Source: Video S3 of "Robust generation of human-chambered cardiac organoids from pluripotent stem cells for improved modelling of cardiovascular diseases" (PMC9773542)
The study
The authors grow three-dimensional cardiac organoids from human embryonic stem cells (H7 line), designed to contain an inner chamber, and test whether they can be used to model heart disease. Endothelin-1 (EDN1), a vasoconstrictor peptide, is used as an inducer of cardiac hypertrophy. Organoids are treated from day 28 of culture with 0, 50 or 100 ng/ml EDN1 for three weeks.

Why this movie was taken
It is the high-dose example, one organoid in week 3 of 100 ng/ml EDN1; companion movies show an untreated control and a 50 ng/ml organoid. It is a single-panel brightfield view with no fluorescent marker; grey level reflects how much light passes through the tissue. The paper describes the chamber in brightfield as a lighter, hollow core in the middle of the organoid. For analysis, the authors took images every 0.1 s and traced the outer boundary and the inner chamber. No clock or scale bar is visible in the first and last frames, and the playback speed of this file is not stated.

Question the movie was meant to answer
How do the outer outline and the inner region of an organoid treated with 100 ng/ml EDN1 behave over time, and is there any regular pattern?

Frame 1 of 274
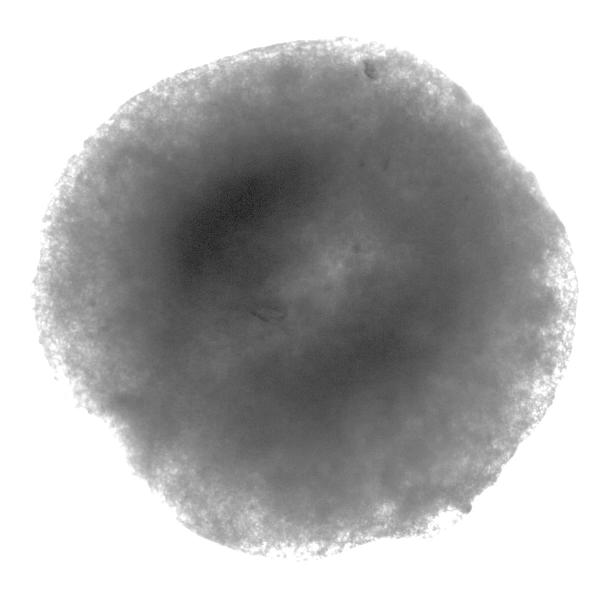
The organoid is a ball of human stem-cell-derived heart tissue in which cardiomyocytes should form a contractile wall around an inner chamber. In cardiac tissue generally, pacemaker-like cells depolarise spontaneously, the action potential spreads through gap junctions, and calcium entering the cytosol lets myosin pull on actin, so the wall shortens with each beat and recoils as calcium is pumped back. Endothelin-1 acts on Gq-coupled receptors on cardiomyocytes; in other heart models this raises calcium signalling, turns on hypertrophic growth and can alter contraction. The movie asks whether, after more than two weeks at the high dose, the wall still beats regularly and whether the chamber changes size with it.

Here the organoid is intact and rounded, with shallow indentations in its outline. Its thin, granular rim passes much light, while the deeper tissue is dense. A lighter, elongated core lies between two dark bands, which fits a narrow chamber flanked by thick wall, although its borders are diffuse and brightness depends on the whole depth of tissue. Thick walls would suit hypertrophy, but dense or dying tissue could also block light, and one organoid without its control cannot decide. A single frame also cannot tell whether the muscle is contracted or relaxed.

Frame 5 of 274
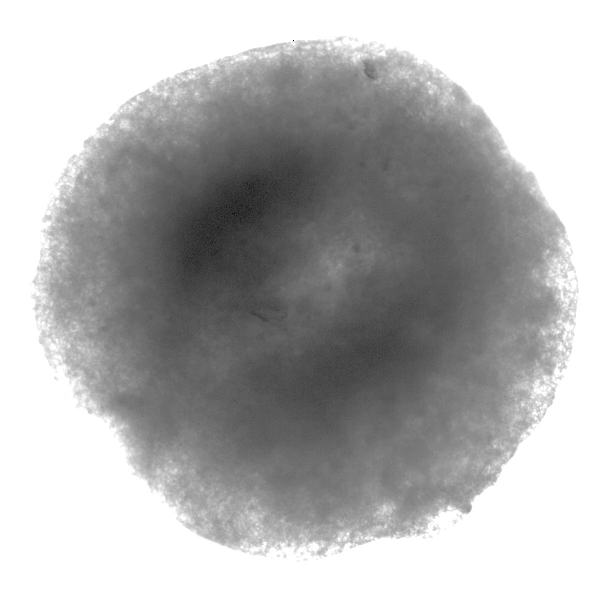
The organoid makes no visible contraction over these five frames. Its outline, the indentations in it and the fine landmarks in and beside the pale core all hold their positions, and the core keeps its width between the dense bands. The slight speckle changes in the darkest tissue are no more than camera noise, where little light gets through.

If each frame is one of the authors' 0.1 s images, this stretch covers only about 0.4 s. That could fit within the rest between beats, when cardiomyocytes have returned calcium to the sarcoplasmic reticulum or pumped it out, and the muscle stays relaxed until the next pacemaker depolarisation. A wall that has stopped beating, or one whose cells shorten too weakly to move this thick tissue, would look the same. The stillness therefore sets a baseline for spotting a beat, but does not yet show any effect of endothelin-1.

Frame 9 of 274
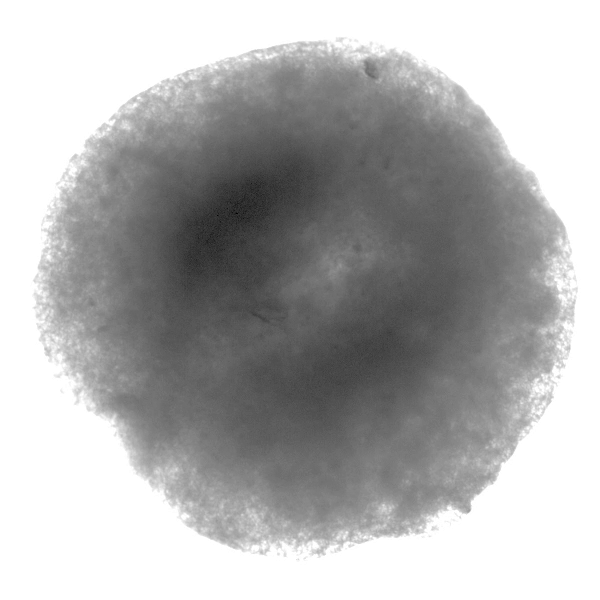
The organoid begins a beat at the end of this interval. It holds its resting shape through frame 8, then the tissue shifts between frames 8 and 9, and its projected area falls by about 0.8% in that single step. Most of the margin moves inward, including the flank beside the densest band and the rim across the core from it. The largest shift is only about 0.4% of the diameter, and only short stretches of rim barely move. Along the lower margin, the small surface bump flattens and the granular texture rearranges. Inward motion from several sides at once argues against a simple drift of the whole organoid and fits muscle shortening, although some tilting through the focal plane may add to it.

The abrupt onset suits an action potential spreading quickly through coupled cardiomyocytes, with calcium release engaging actin and myosin, though neither signal is visible here. The earlier stillness now looks more like rest between beats than a wall that has stopped. The brighter part of the pale core seems to narrow by a percent or two, but its blurred border leaves this doubtful, so chamber emptying is not shown. Recoil and a repeat are needed to confirm a beat and any rhythm.

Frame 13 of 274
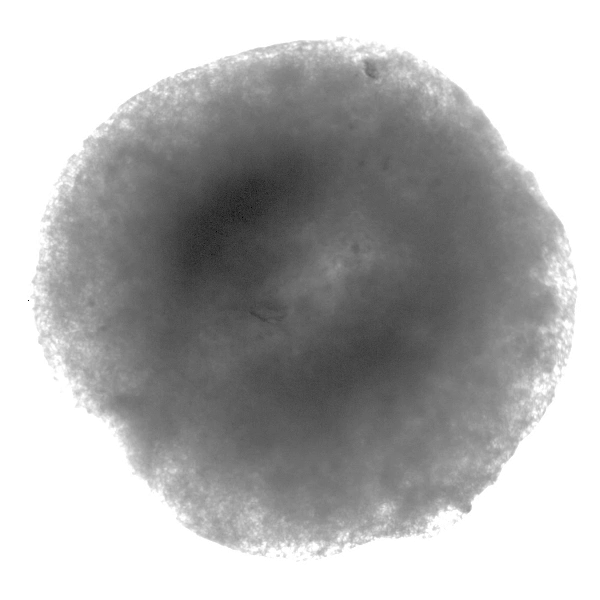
The organoid holds its contraction briefly and then begins to relax, which supports the earlier reading of a beat. Its projected area is smallest at frame 10, about 0.8% below rest, and stays nearly as small at 11. It recovers through 12 and 13, with about a third of the shrinkage still left at 13. The margin does not recoil together: the flank beside the densest band returns first and is slightly outside its resting position by frame 12, while the rim across the core is still drawn in. Neighbouring regions probably relax at slightly different times, or the organoid rocks as the muscle lets go. The bump on the lower margin rounds up again, while the crease and the dark spot near the core are still slightly displaced.

Shortening took one or two frames, whereas recovery is still unfinished three frames after the peak. This asymmetry fits heart muscle: calcium release is abrupt, but relaxation must wait for calcium to be pumped away and cross-bridges to detach, after which stretched tissue probably springs back. The outline moves by roughly 0.4% of the diameter at most, and the core's borders are too diffuse to show filling. One beat gives no rhythm, and its weakness cannot be assigned to endothelin-1.

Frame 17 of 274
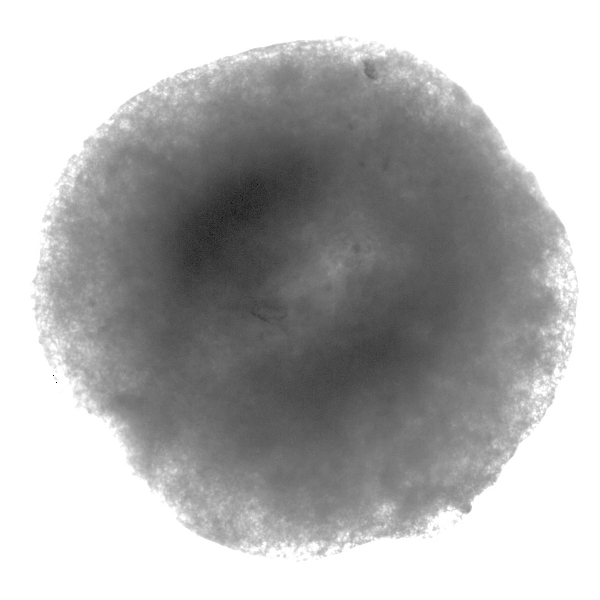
The organoid finishes relaxing and then rests, with no second abrupt contraction. Its projected area, still about 0.26% below rest at frame 13, is within 0.1% by frame 14 and then creeps back to rest by 17. The dark spot in the core and the crease beside it slide back over the same frames by about 0.2% of the diameter, most of it in the first frame. This quick recoil followed by a slow tail, back toward the pre-beat position, fits the end of relaxation, probably the last cross-bridges detaching and viscoelastic tissue settling. A slight tilt through focus could contribute.

The muscle therefore seems to be resting again, probably with cytosolic calcium low while pacemaker-like cells drift toward their next threshold. With no new onset in the eight frames after frame 9, the next interval must exceed eight frames, or 0.8 s if each frame is 0.1 s. Rhythm, and any influence of endothelin-1 on it, still needs a second beat.

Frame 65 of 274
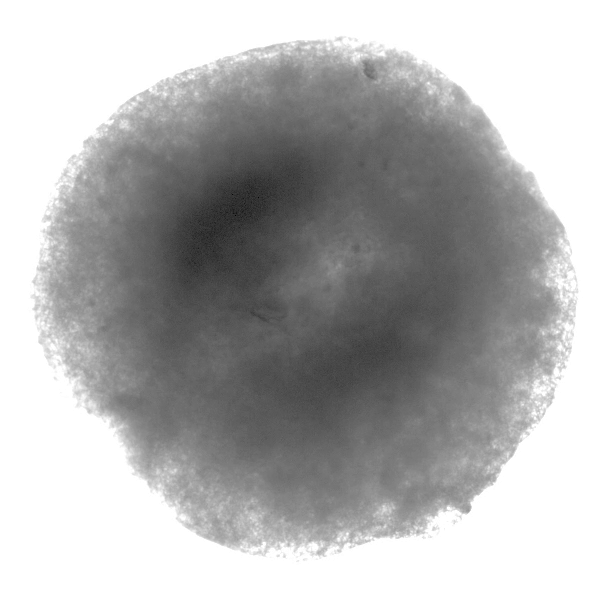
The organoid beats three times in this stretch, so the contraction seen earlier was not a one-off twitch. Contractions begin at frames 25, 41 and 57, each 16 frames after the one before, counting from the first beat at frame 9. That steadiness (about 37 beats per minute at 0.1 s per frame) is what one dominant pacemaker region driving coupled cardiomyocytes would produce, although no electrical signal is recorded.

The beats closely repeat one another. In the last, the area falls by about 0.8% at frame 57, stays low through 59, has recovered a little over half by 61 and is close to rest by 63. Each time most of the margin moves inward by up to 0.4% of the diameter, on the side of the densest band and across the core from it, and the same short stretches of rim barely shift. Such a fixed pattern suggests that the same arrangement of muscle is engaged at every beat.

Between beats the outline and pale core return to nearly their earlier state, so the wall recoils without lasting shortening. The crease varies even at rest, so its narrower look now is probably focus. Chamber emptying and an endothelin-1 effect remain unshown.

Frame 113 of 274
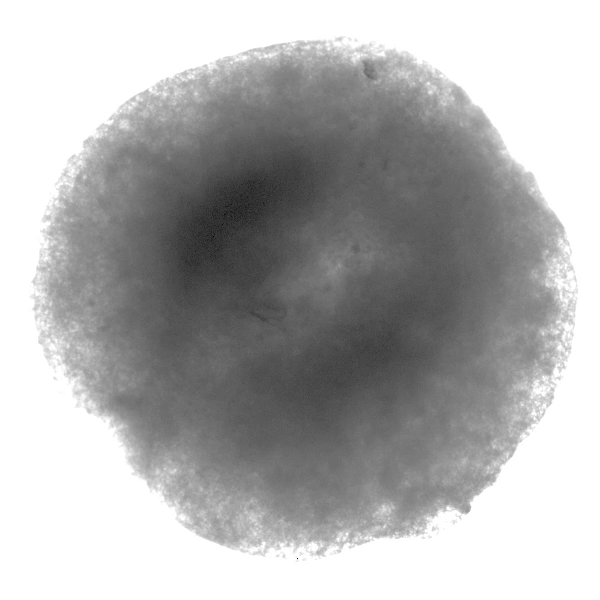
The organoid keeps an almost clock-like beat, and its wall returns to much the same resting state. Contractions begin at frames 73, 89 and 105, again about 16 frames apart, as expected if one dominant pacemaker region fires on time and the tissue follows every impulse.

The last of these is typical. The wall is at rest up to frame 104, is well into shortening at 105 and smallest at 106. It stays drawn in through 108, has recovered a little over half by 109 and is near rest by 111. The area again falls by about 0.8%, with the same parts of the margin moving inward, so neither the strength nor the pattern of contraction has changed noticeably.

At rest, the outline, dense bands and core width closely match frame 65, so the wall shows no progressive shortening or dilation. The crease looks more open and a small spot in the core is fainter, probably because the tissue lies slightly differently in focus. Chamber pumping remains unshown, and the small movement cannot be attributed to endothelin-1 without the control.

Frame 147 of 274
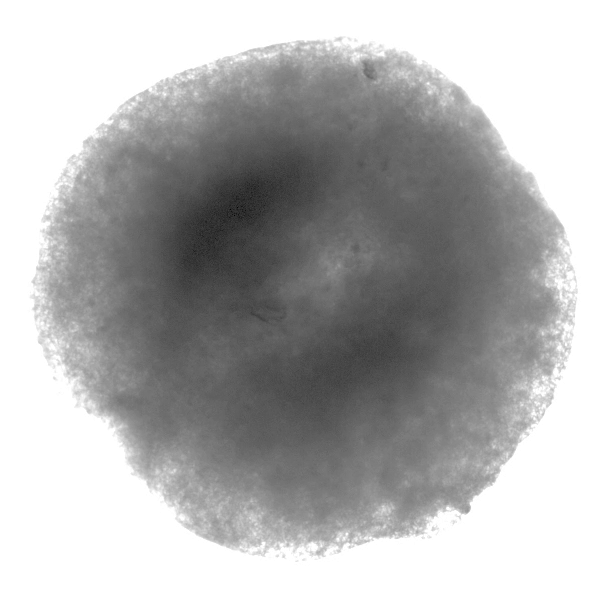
The organoid beats twice more, at frames 122 and 138, and its wall returns to the same resting state. The two intervals are about 16.3 frames, slightly longer than the 16.0 of the first beats. The pacemaker region therefore still drives the tissue without a dropped or extra beat, at about 37 beats per minute if frames are 0.1 s apart.

In the second beat the wall is still up to frame 137, shortens almost fully by 138 and is smallest at 139. It is still drawn in at 141 and has largely recoiled by 142 to 143. The area falls by a little over 0.8%, as before, and the rims on both sides of the core take part as in earlier beats, with shifts of up to about 0.4% of the diameter. Muscle on both sides may shorten, or one side may pull the other along.

The resting outline and core width match frame 113, so there is no lasting remodelling. The core's blurred borders change too little to show pumping, so emptying of the chamber remains unshown.

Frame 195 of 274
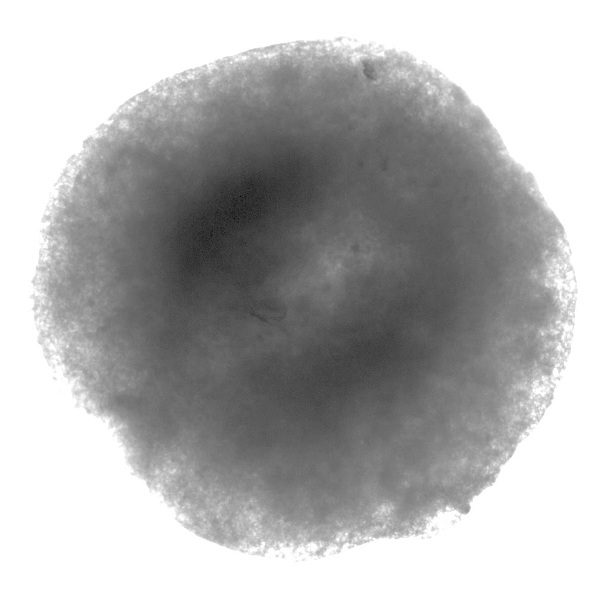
The organoid beats three times, at frames 154, 171 and 187, and each contraction is fully reversed. The intervals run at about 16.2, 16.4 and 16.6 frames, a little longer than the 16.0 at the start. The rhythm is still regular, which suits one dominant pacemaker driving coupled cardiomyocytes, but that pacemaker may be slowing very slightly.

In the last beat the wall rests through frame 186, is already well shortened at 187 and is smallest at 188. It stays drawn in through 190, has recovered more than half by 191 and is close to rest by 193. The area falls by about 0.8%, so contraction is as abrupt and as small as before, and the slower pace has not visibly weakened it.

The resting outline, dense bands and core width closely match frame 147, so the wall accumulates no shortening or dilation. The core's brighter part seems to narrow by only a percent or two with each beat, too little and too blurred to call pumping: thick or stiff tissue may restrict it, or its borders may hide a larger change. Neither explanation can yet be tied to endothelin-1.

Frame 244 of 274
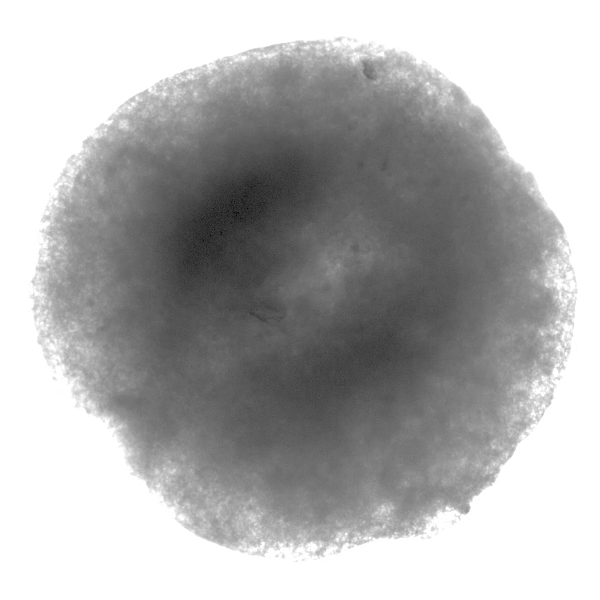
The organoid beats at frames 204, 220 and 237, and its wall again recovers fully. The intervals are about 16.6, 16.4 and 16.8 frames, so the lengthening of the cycle continues: from about 37.5 beats per minute over the first beats to about 36 now, if frames are 0.1 s apart. The pacemaker cells probably take slightly longer to reach threshold, through cooling, light or ordinary variation; the movie cannot say which.

In the last beat the wall rests to frame 236, shortens by 237 and is smallest at 238. It is still partly displaced at 240 and has nearly recoiled by 242. The area falls by about 0.85%, no less than in the early beats, so the slowing is not accompanied by weaker contraction. The margins on both sides of the core move inward as before.

The resting outline and core match frame 195, so no lasting shortening or dilation accumulates. Chamber pumping and any endothelin-1 effect remain unshown.

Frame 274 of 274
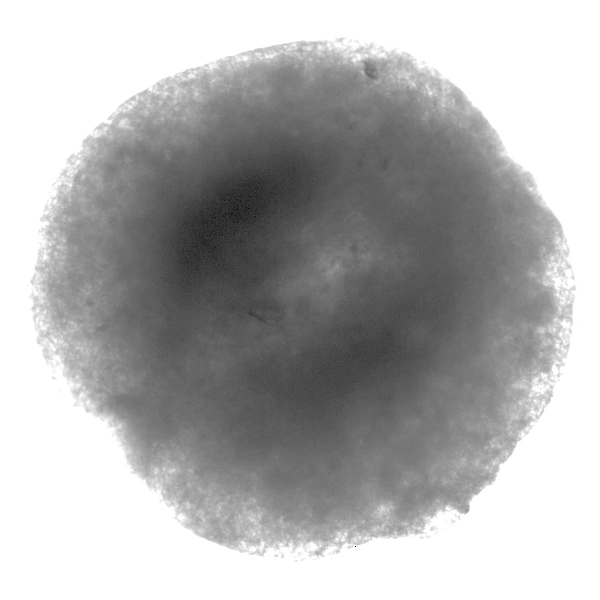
The organoid beats twice more, at frames 254 and 270 to 271, and the recording ends before the last beat has fully recoiled. The wall is still completing its recoil from the first of these at frame 258, then rests until 269. It is already more than halfway into contraction at 270, smallest at 271 and still drawn in at 273. By 274 about half the shrinkage has been recovered, while parts of the rim remain about 0.3% of the diameter inside their position at frame 244. The last frame therefore shows the middle of relaxation, probably with calcium being cleared and cross-bridges detaching, rather than lasting shortening.

The last two intervals are about 16.7 and 16.8 frames, against 16.0 at the start. Across the movie, 17 beats come with none missed or added, at a mean of 16.3 frames (near 37 per minute at 0.1 s per frame), and the pace slows gradually by about 4%. The strength of contraction does not fall.

The movie thus supports regular, small, reversible contraction, probably paced by one dominant region. The core's border is too blurred to settle how far it narrows, so chamber pumping remains unshown. Linking this small movement to hypertrophy or endothelin-1 requires the control and replicate organoids.

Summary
This organoid behaves as a small, self-paced piece of heart muscle. It rests, contracts abruptly and then recoils more slowly. It makes 17 beats, starting near frames 9, 25, 41, 57, 73, 89, 105, 122, 138, 154, 171, 187, 204, 220, 237, 254 and 270 to 271, with none missed or added. The mean interval is 16.3 frames, or about 37 beats per minute if frames are 0.1 s apart. Such timing suits one dominant pacemaker region whose action potentials spread through coupled cardiomyocytes. In each beat the projected area falls by about 0.8% within one or two frames, stays low for about two more, and is within 0.15% of rest about five to six frames after onset. In heart muscle, calcium release drives fast shortening, while relaxation waits for calcium clearance and cross-bridge detachment; neither was imaged. The margin moves inward by up to about 0.4% of the diameter. The wall returns to almost the same resting shape, apart from the last beat, which is cut off about halfway through recoil.

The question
The movie answers this partly. The outer outline clearly follows a regular pattern: brief inward shifts of nearly constant size recur every 16 to 17 frames, separated by longer rests. Intervals vary by less than 2% and lengthen slowly. The inner region is less clear. The pale core dims very slightly at the start of each beat, and its brighter part appears 1 to 2% narrower before recovering, so it does change in step with the wall. Its fainter border shows no consistent narrowing, and a small tilt or thickening of the wall over it could mimic the change, so chamber pumping is neither shown nor excluded. Its resting width is similar throughout. Whether endothelin-1 weakened, slowed or thickened this organoid cannot be judged from one example. Wall movement is also small in the companion untreated and 50 ng/ml organoids (rim shifts averaging about 0.2% of the diameter, against roughly 0.3% here), so small movement alone is no sign of a drug effect.

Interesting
1. The wall relaxes unevenly in every beat: the flank beside the densest band recoils first and slightly overshoots, while rims on the far side of the core are still drawn in. Regions may differ in how fast they clear calcium, or the organoid may rock as it relaxes. Confidence is high for the uneven motion and low for its cause. Calcium imaging with displacement mapping, then troponin T staining of sections, would test it.

2. The beat slows gradually, from about 16.0 frames per cycle in the first four intervals to 16.7 in the last four, without weakening. Cooling is one candidate, since stem-cell-derived cardiomyocytes beat faster when warmer (PMC10098744); light exposure or normal variability are others. Confidence is high for the slowing and low for its cause. Longer timestamped recordings at controlled temperature and different light doses would help.

3. This organoid keeps steadier time than the single companion examples, whose intervals vary by roughly 8 to 9%. Endothelin-1 might stabilise the pacemaker, or organoids may simply differ. Confidence is low with one organoid per dose. Beat-to-beat variability across many organoids at each dose would test it.

4. The core changes little although the wall beats. The tissue might be stiff, fibrotic or dying, or the chamber might be closed and filled with nearly incompressible fluid. Confidence is low, because the borders are blurred. Light-sheet imaging with dye in the lumen, stiffness measurements, and collagen and cell-death staining could separate these.

